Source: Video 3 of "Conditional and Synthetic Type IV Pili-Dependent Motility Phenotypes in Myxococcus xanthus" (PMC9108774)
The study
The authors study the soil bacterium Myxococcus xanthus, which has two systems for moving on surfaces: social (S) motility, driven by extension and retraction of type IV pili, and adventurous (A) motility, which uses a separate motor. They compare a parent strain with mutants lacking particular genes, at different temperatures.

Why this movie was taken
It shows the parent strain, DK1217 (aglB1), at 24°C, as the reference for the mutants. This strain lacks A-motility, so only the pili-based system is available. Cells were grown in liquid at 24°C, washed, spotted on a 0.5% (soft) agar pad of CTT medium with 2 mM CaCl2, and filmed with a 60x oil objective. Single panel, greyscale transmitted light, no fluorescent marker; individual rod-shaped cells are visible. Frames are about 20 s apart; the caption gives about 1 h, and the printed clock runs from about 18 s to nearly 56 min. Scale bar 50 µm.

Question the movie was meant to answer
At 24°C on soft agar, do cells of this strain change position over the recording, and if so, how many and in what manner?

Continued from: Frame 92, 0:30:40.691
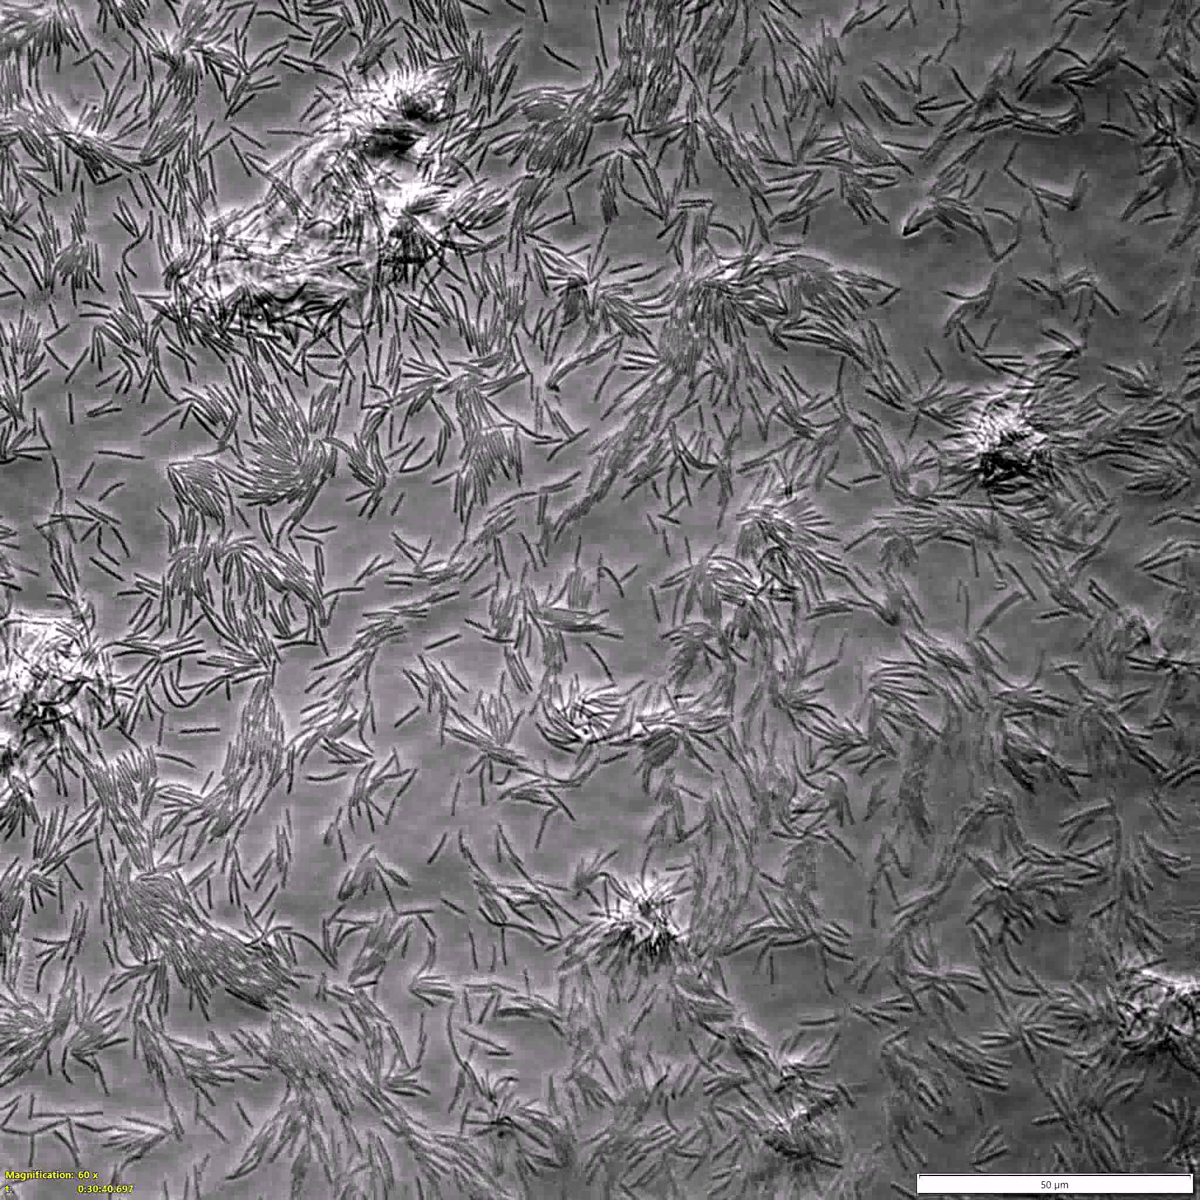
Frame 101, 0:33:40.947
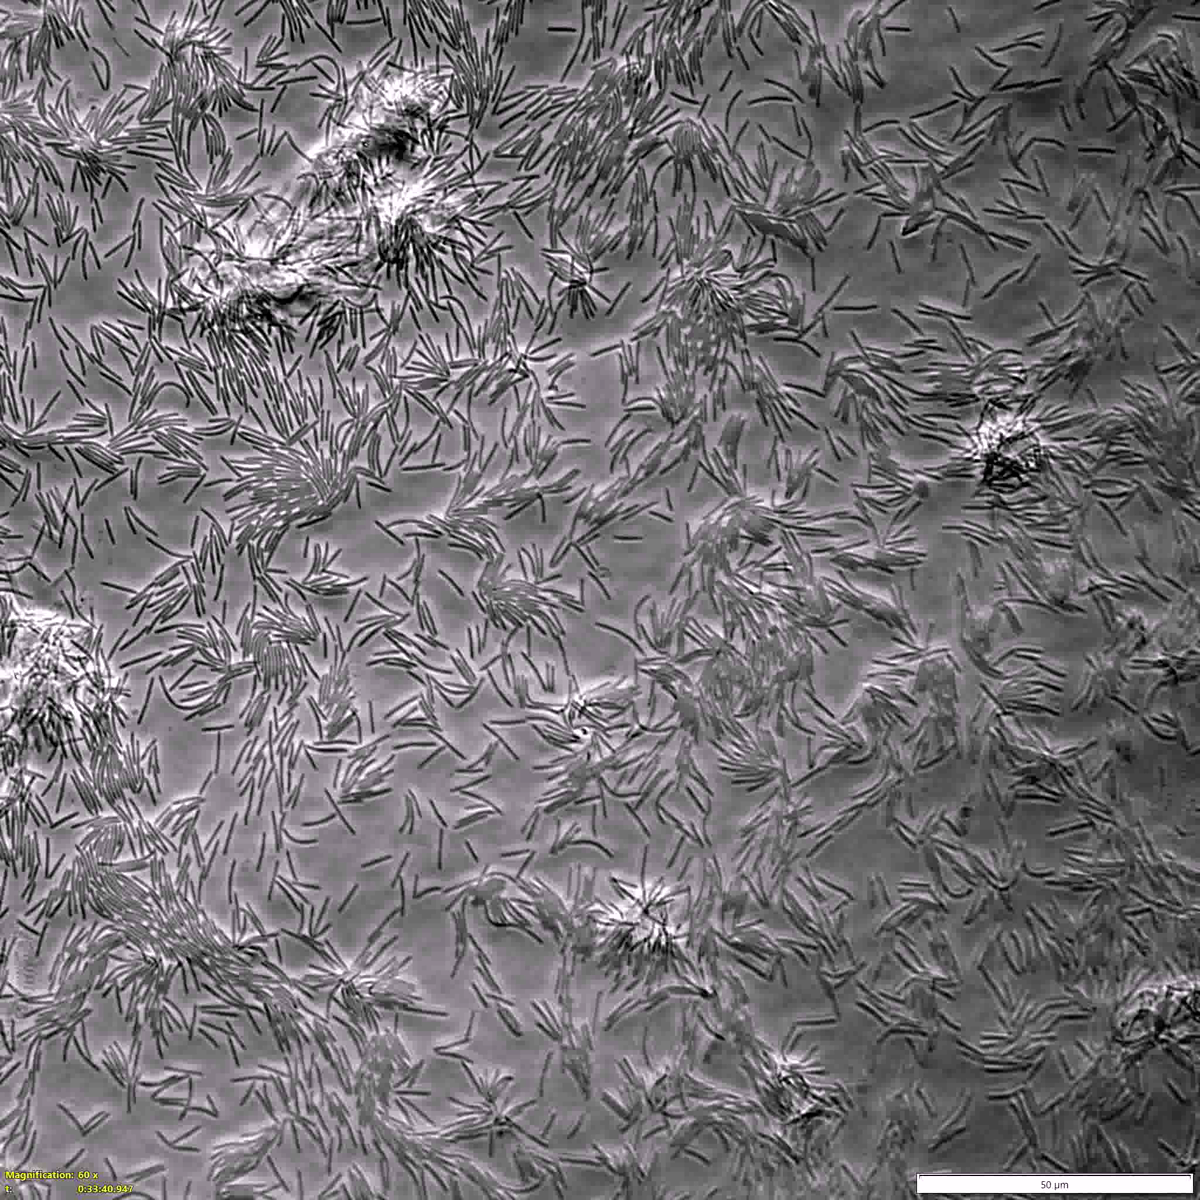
The pili-driven cells turn most of the last few minutes' links over. The long chain toward the newer hub lasts about a minute: the hub's diagonal column thins and breaks up, leaving short bundles in the gap, while the hub rounds into a star with a shorter column beneath it. Loosely spaced cells probably share too few pilus contacts to carry tension that far, though some may simply have reversed.

Under the upper clump, the large fan meets the arch below again after about a minute and a half, forming a curved arm. That joint also fails, and the fan ends as a dense wedge converging on one side. Beside it, a hanging fan is drawn up roughly 15 µm into the row of cells above, which becomes a small star. A neighbouring star tightens in place into overlapping cells.

The older star between the clumps finally loses its compact core, opening into a broad sheet, so even a hub that held for many minutes can be dismantled.

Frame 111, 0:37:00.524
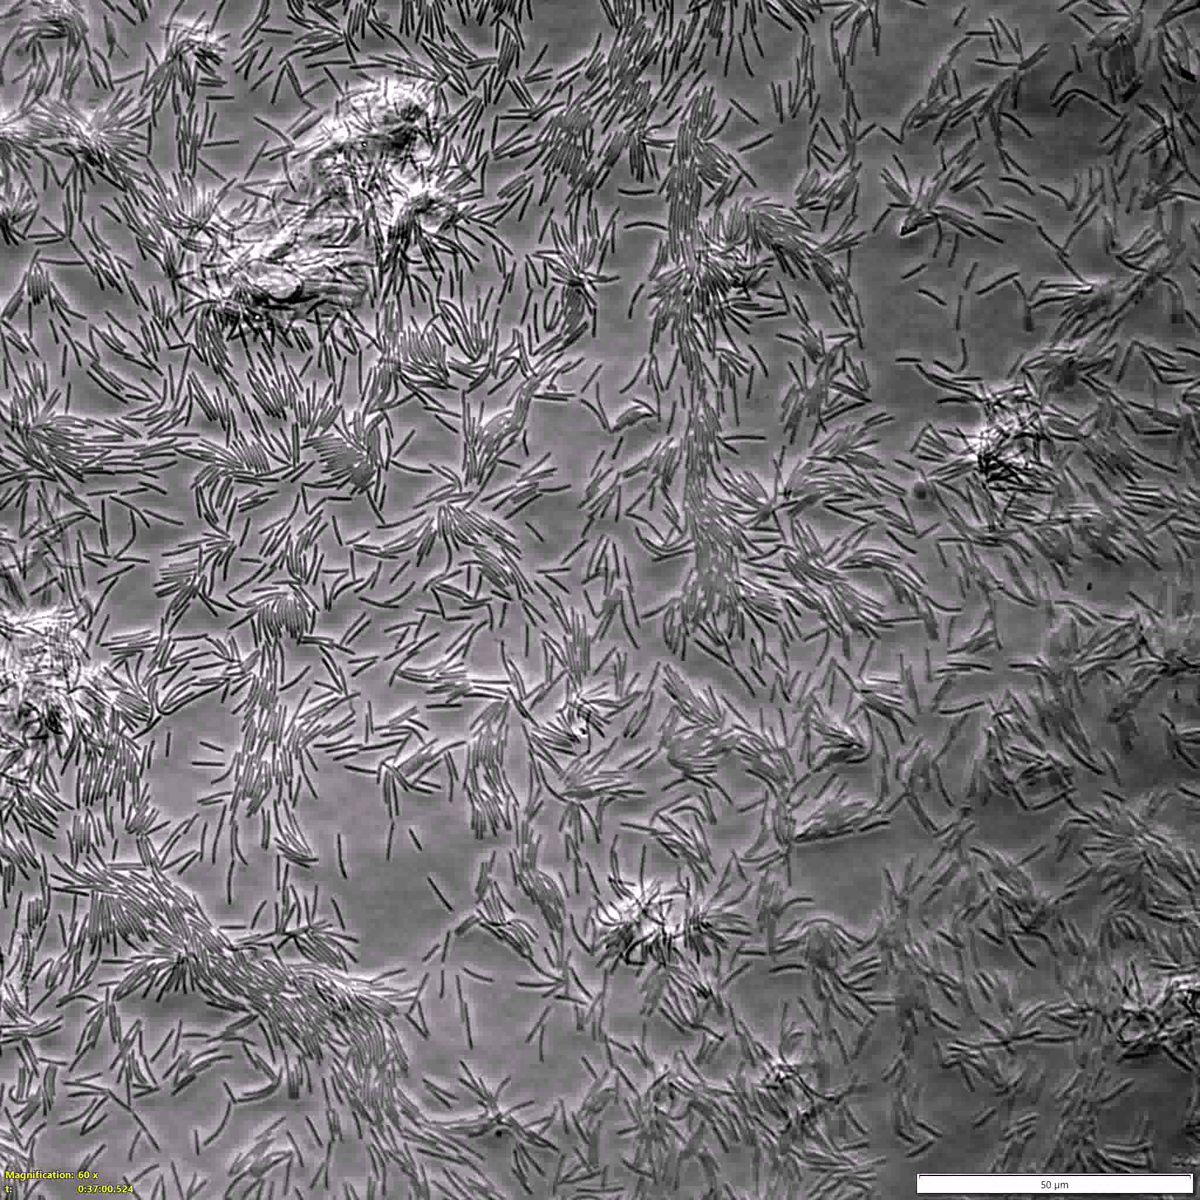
The pili-driven cells now rebuild a long link, this time as a continuous column. The column beneath the newer hub extends downward while the cell-rich area where the older star had opened out draws together into a tapering wedge. By about two and a half minutes the two meet, and a strand above the hub brings the line to roughly 90 µm. Its close, end-to-end packing probably gives many more pilus contacts than the earlier loose chain, so tension from both ends could keep it straight. Cells simply following one another could also align it.

Beside the left-edge clump, a small fan and bundles first merge into an arch, which then parts into a domed fan above a long column. Under the upper clump, the dense wedge swells early, then shrinks to a compact fan about 10 µm away as cells spread around it. Near the lower edge, the broad sheet lengthens into a thick stream and neighbouring ground empties, so cells are redistributed as links form.

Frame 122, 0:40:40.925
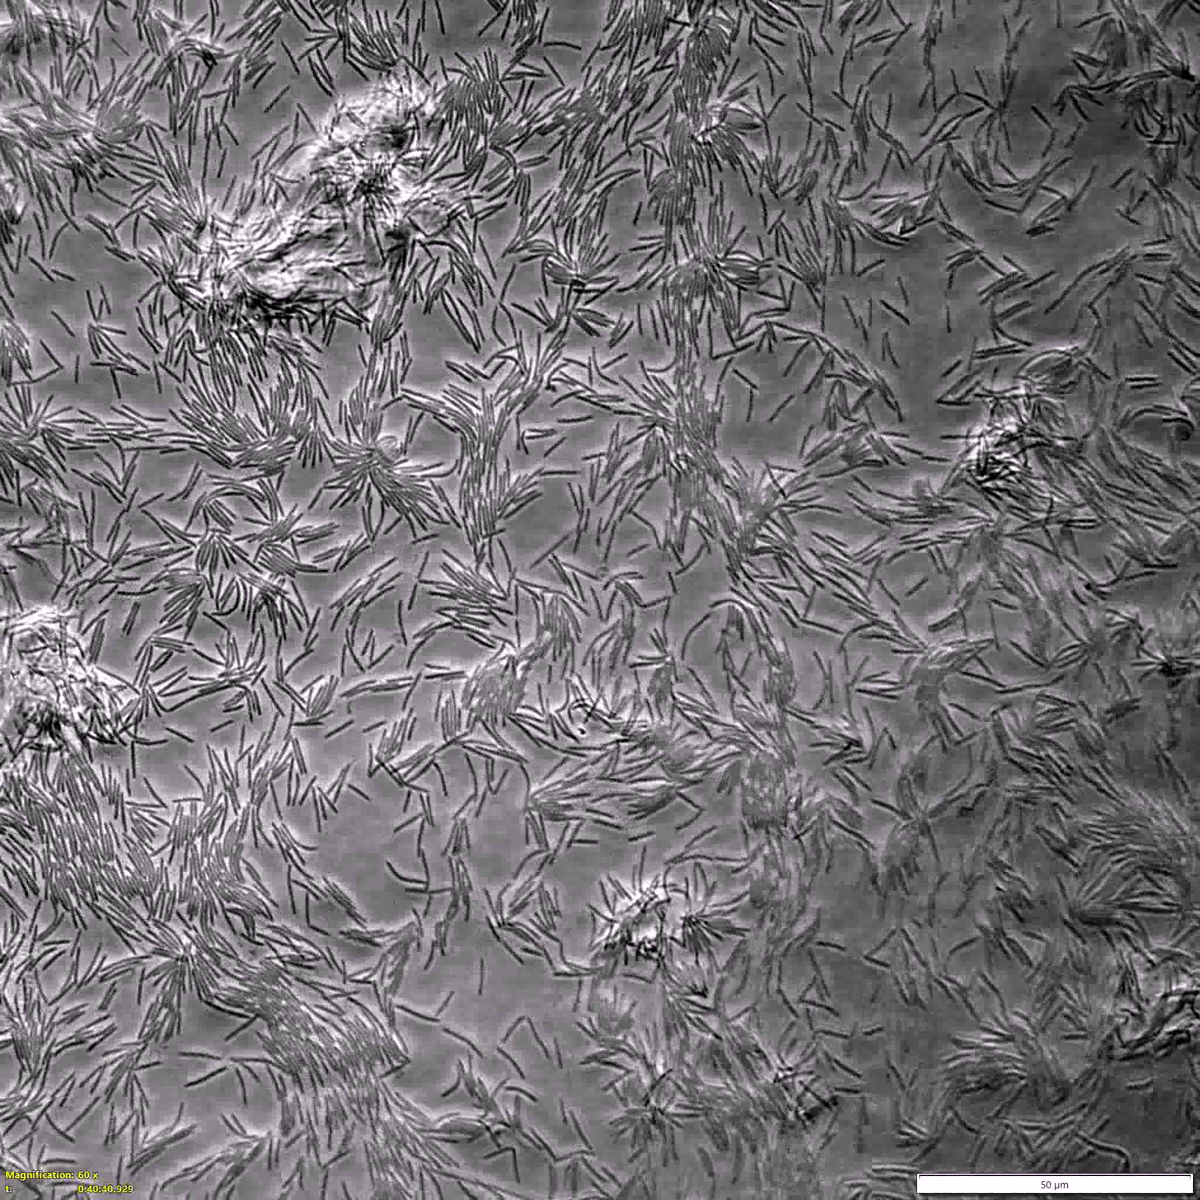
The pili-driven cells now shift their links from one set of partners to another. Beside the left-edge clump, the long column parts from its domed fan within about the first minute and a half and thins. The remaining cells end up near the thick lower stream, which by the end has broadened into a loose, aligned sheet reaching the clump's underside. The domed fan briefly becomes two, then loosens. Probably pulls toward the cell-rich stream won once the upper contacts failed, though reversals could have sent the column's cells downward. Nearby, a hanging bundle is drawn up roughly 15 µm into a compact raft.

Even close packing does not make a bridge permanent: the 90 µm column keeps its upper part, but its lower wedge disperses and its end splays into branches. That weakens my suggestion that more contacts stabilise it for long. The star-shaped hub on the column holds its place. Under the upper clump, the compact fan becomes a radial star beside a new column.

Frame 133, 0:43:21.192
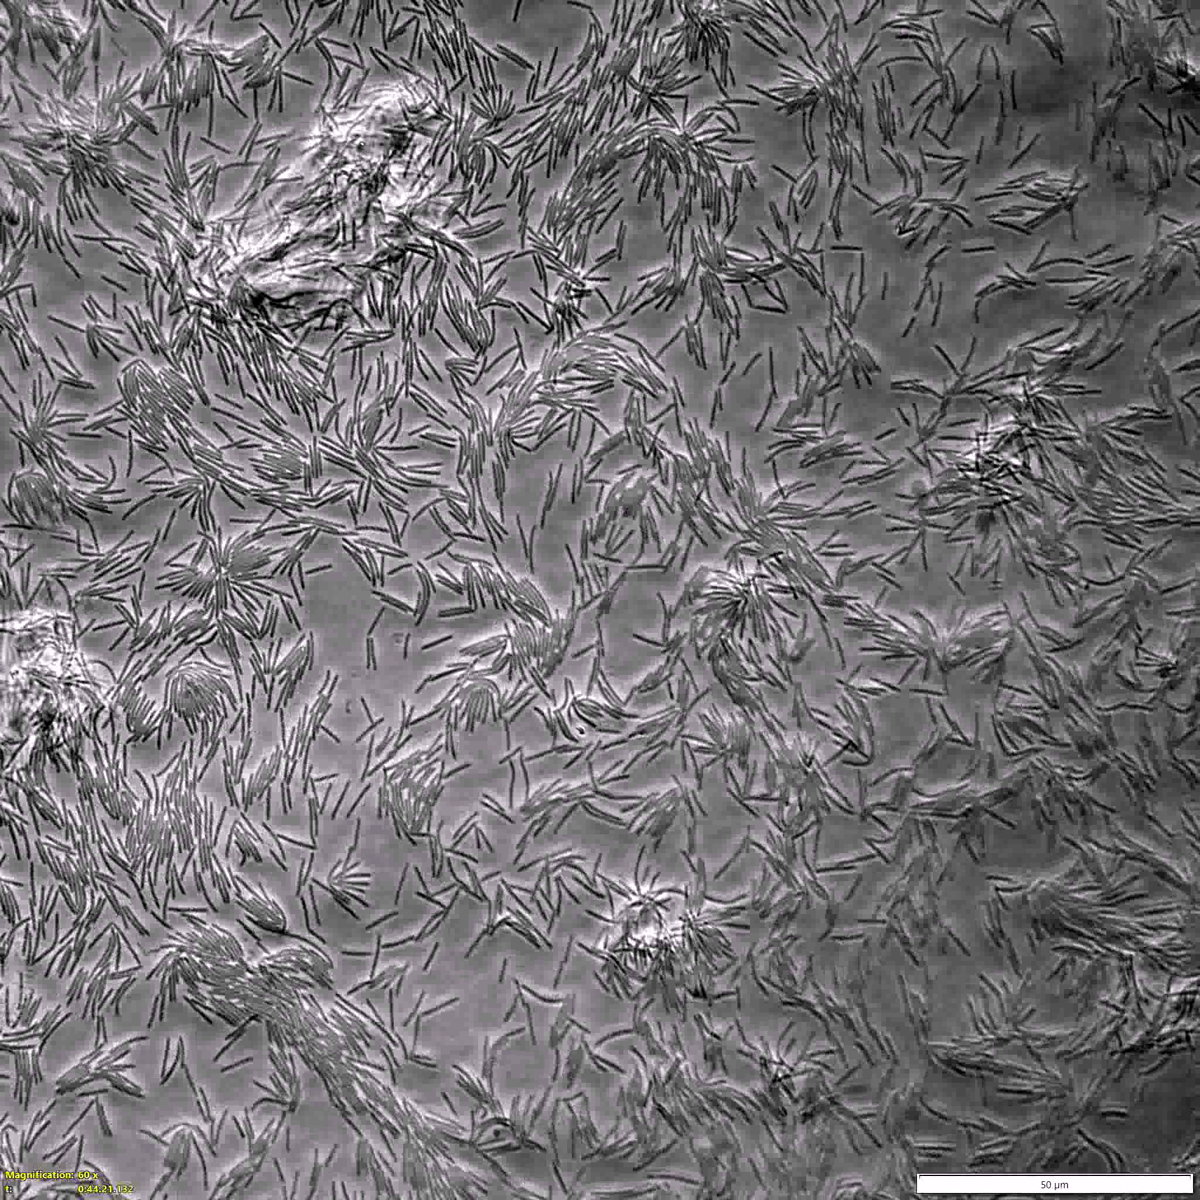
The pili-driven cells now split another broad connection. The aligned sheet joining the lower stream to the left-edge clump first condenses into a dense band, which then works upward beside the clump. Its leading cells curl into a compact dome within the last minute or so, while the lower stream narrows and ends in a rounded head, leaving a loose zone between. Probably retraction drew cells toward both ends until the middle thinned, though reversals could divide a sheet in the same way.

Above the dome, several small fans merge into one star about midway through, which keeps its centre as ground beside it empties, so local gathering is probably fed by nearby cells.

Between the clumps, the upper column that outlasted its wedge finally breaks up. Its star loosens, arched rafts form nearby, and a new star gathers near the column's former lower end. Hubs therefore turn over along with the bridges, while the thick clumps still stay put.

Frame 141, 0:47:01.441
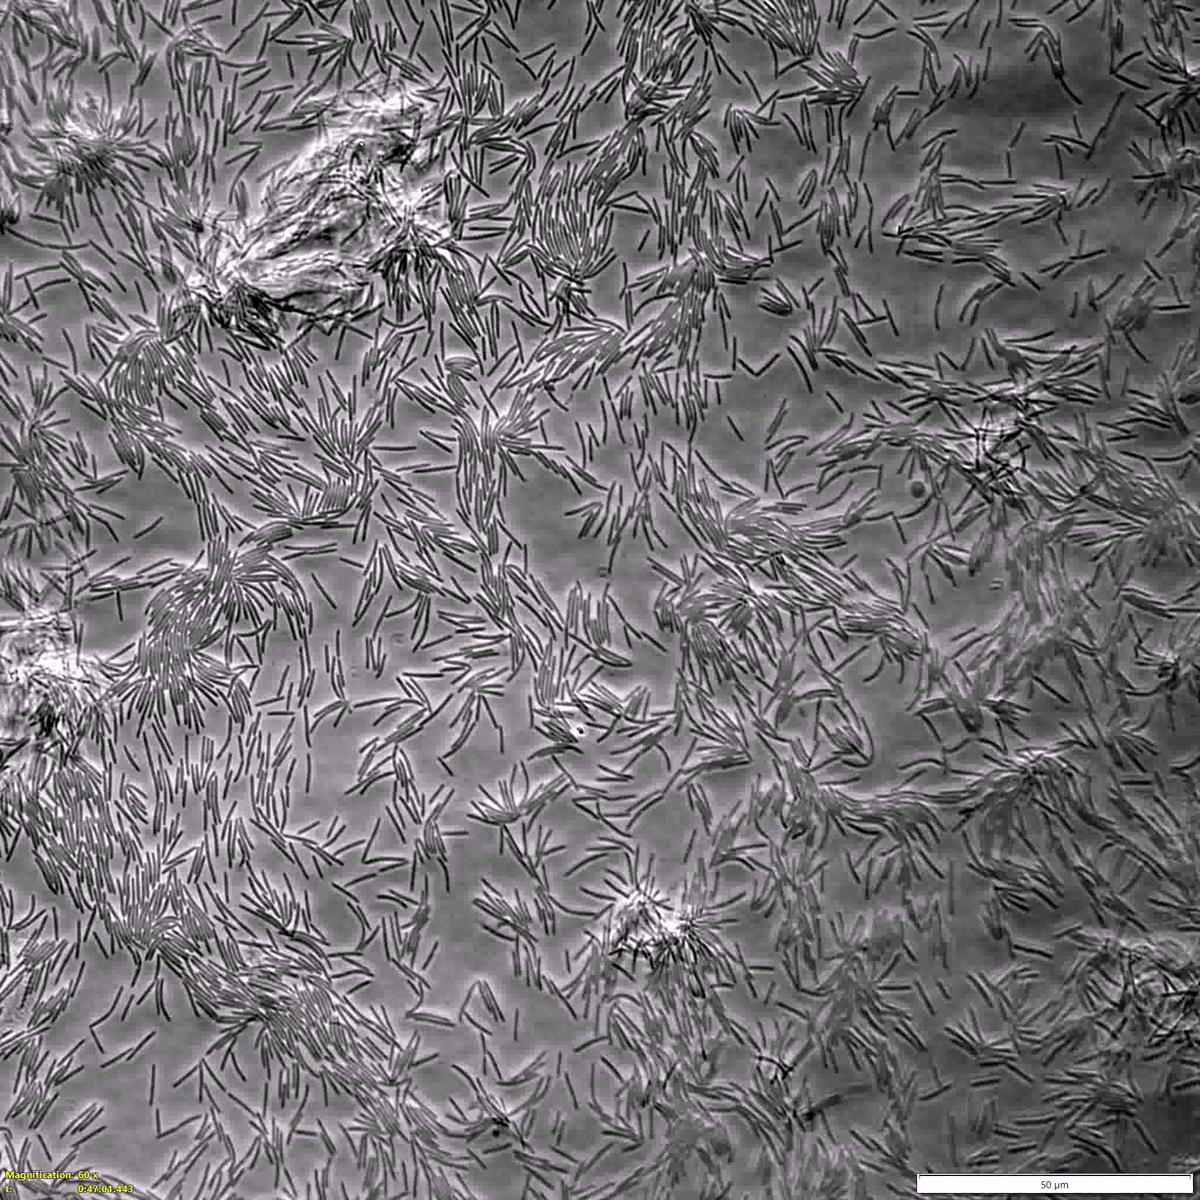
The pili-driven cells now reverse the split beside the left-edge clump, reconnecting both of its ends over about 2 min 40 s by the printed clock. The compact dome loses its curl within the first minute and opens into a fan pointing at the star above. It joins the star by a little over two minutes, forming a dense, tapering bridge while the star keeps its centre. Probably retraction between the two groups straightened the dome, though its leading cells may simply have migrated toward the star.

Below, aligned cells fill the loose zone again and link the clump's underside to the lower stream's rounded head. Such thinning and refilling suggests cells are pulled or reverse both ways along the same route.

Toward the middle, an elongated raft stretches, then scatters, while a winding column roughly 50 µm long forms below the upper clump. The arched rafts beside it straighten into wedges and streams. Bridges thus still form late in the recording, with no clear sign that motility is slowing.

